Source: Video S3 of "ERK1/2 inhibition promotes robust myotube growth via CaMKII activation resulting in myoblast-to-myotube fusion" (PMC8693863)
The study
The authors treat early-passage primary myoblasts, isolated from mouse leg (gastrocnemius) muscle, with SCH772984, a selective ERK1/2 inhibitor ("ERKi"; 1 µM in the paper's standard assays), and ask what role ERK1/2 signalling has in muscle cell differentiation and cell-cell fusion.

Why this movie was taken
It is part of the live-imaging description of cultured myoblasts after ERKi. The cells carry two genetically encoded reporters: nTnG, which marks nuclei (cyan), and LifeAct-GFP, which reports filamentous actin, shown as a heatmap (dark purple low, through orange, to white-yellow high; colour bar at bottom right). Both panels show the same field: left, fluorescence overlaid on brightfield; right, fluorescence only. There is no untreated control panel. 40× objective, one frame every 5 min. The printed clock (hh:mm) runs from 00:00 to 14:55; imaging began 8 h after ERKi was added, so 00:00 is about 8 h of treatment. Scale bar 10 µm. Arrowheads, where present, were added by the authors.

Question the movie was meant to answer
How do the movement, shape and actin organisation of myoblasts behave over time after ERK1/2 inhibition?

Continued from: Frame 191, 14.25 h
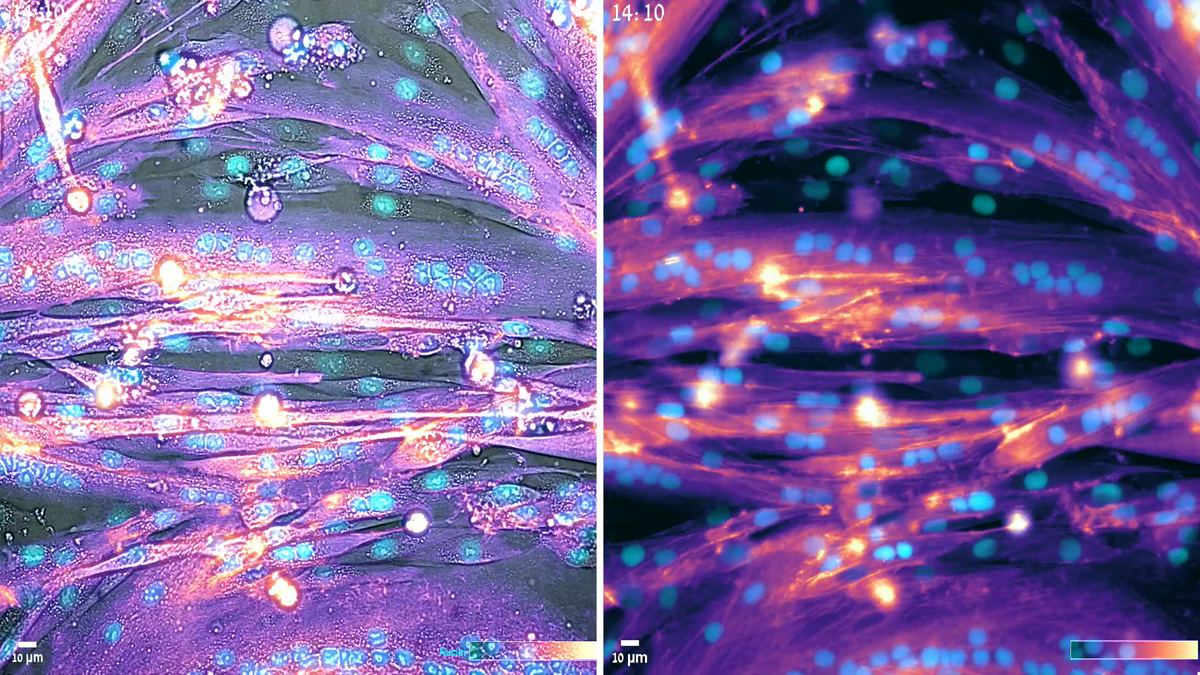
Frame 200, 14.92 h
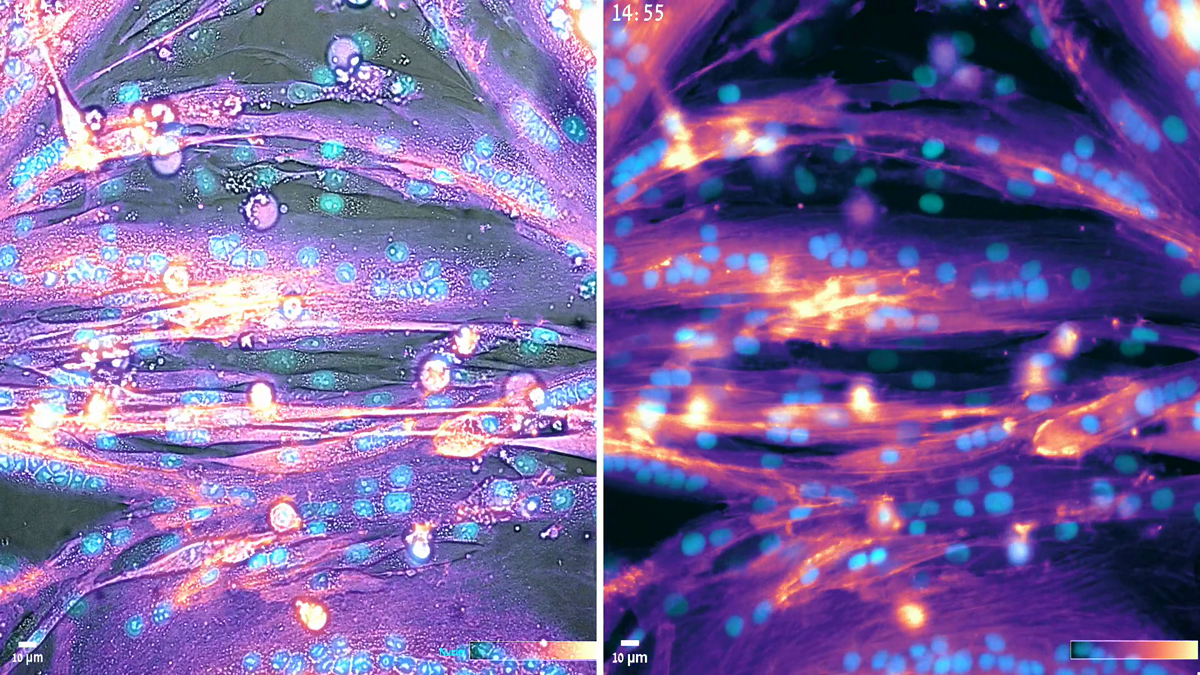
About 22.9 h into inhibition, the myotubes are still contracting from their free ends. In the arched cell above the upper band, the ragged, LifeAct-rich end drew back from about 14:25 and had condensed beside the tethered cell end by 14:50. That tethered end re-spread briefly at 14:20 before compacting, so its rounding was reversible. The diagonal myotube crept inward by about two more nuclear diameters, its end now a smooth, LifeAct-lined bulb, as expected from slow cortical shortening.

The oblique cables beside the upper band tightened into a dense actin patch by 14:30 and persisted, probably as a local contraction. Toward the right border, the staggered nuclei separated into two sets: four travelled on together by about 20 µm in 40 min and formed a tight file by 14:50, while two stayed almost still under weaker LifeAct. They may follow separate tracks in one cytoplasm, but two overlapping cells explain this at least as well.

Over the movie, motile, dividing myoblasts gave way to aligned, probably multinucleated, contractile cells. Membrane opening was never resolved, and without an untreated panel this movie cannot attribute the sequence to ERK inhibition.

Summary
ERK-inhibited myoblasts changed from motile single cells into aligned, probably multinucleated, contractile myotubes. At 00:00 (about 8 h of inhibitor) most were mononucleated, spread and modestly LifeAct-labelled. Until about 03:55 they crawled and glided past one another while some still divided. From about 02:00 to 06:30 they repeatedly gathered into LifeAct-rich clusters and strands, most of which dissolved, as expected if actomyosin pulls across short-lived adhesions. By 06:30 one low-LifeAct cell apparently held about five nuclei in a row, and LifeAct then spread along it until about 07:15, by fusion or by a bright cell sliding over it. Tension was now shared along parallel files. Between 09:00 and 10:35 nuclei lined up in rows or clusters, and one nuclear file moved as a unit inside a retracting, smooth-sided cell. Late on, the cables became broad bands while some ends let go: one myotube released by 12:10, paused, then crept inward to 14:55. Rounded, probably dying cells accumulated beside them. In other work, Myomaker and Myomerger (Myomixer) together confer fusion (PMC5461499); this movie does not report them.

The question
The movie answers it clearly as description, but only partly as evidence for ERK1/2's role. Movement shifts from individual crawling (00:00–03:55) to collective alignment (06:30) and then to nuclear repositioning and shortening of large cells (10:35–14:55); the typical nuclear step roughly halves, from about 4 to 2 µm per 5 min. Shape goes from polygonal or spindle-like to long bands. LifeAct on the display scale about doubles by 07:30, falls as gaps open around 11:00–12:30, then partly recovers. Actin shifts from scattered foci and rounded cortices (00:00), through temporary clusters and hubs (03:15, 06:30), to long parallel cables with local contractions (10:35, 14:55). Nuclear rows strongly suggest fusion, but membrane opening was never resolved. Without an untreated panel, crowding, time in culture and ERK inhibition cannot be separated here. In other work with the same reporters and inhibitor, motility fell and actin signal rose during differentiation at about 7.5–14.5 h, with fusion about 3 h later, while DMSO-treated cells kept proliferating and mostly stayed undifferentiated (PMC10912675).

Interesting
1. Some cells divided until about 03:55, roughly 12 h into inhibition; I found no clear later division. They may have passed G1 commitment before treatment, or inhibition may be incomplete. I am confident of most divisions, not the cause. FUCCI imaging with an ERK activity reporter would test this.

2. Six nuclei in one band formed a file by 12:50 and bunched by 14:10; four then travelled on as a tight file by 14:50 while two stayed behind. Microtubule motors may sort nuclei within one myotube, but two overlapping cells fit at least as well. My confidence in shared cytoplasm there is low to moderate. A membrane label, with nocodazole or kinesin-1 depletion, would separate these.

3. Flat, low-LifeAct cells, many apparently mononucleated, remained between myotubes at 14:55, though one similar cell held a nuclear rosette at 10:35. Some may be undifferentiated reserve cells, late fusers or very thin myotubes. They clearly persist, but their identity is a guess. Pax7, myogenin and myosin heavy chain staining after tracking, then inhibitor washout, would show whether they differentiate or resume division.

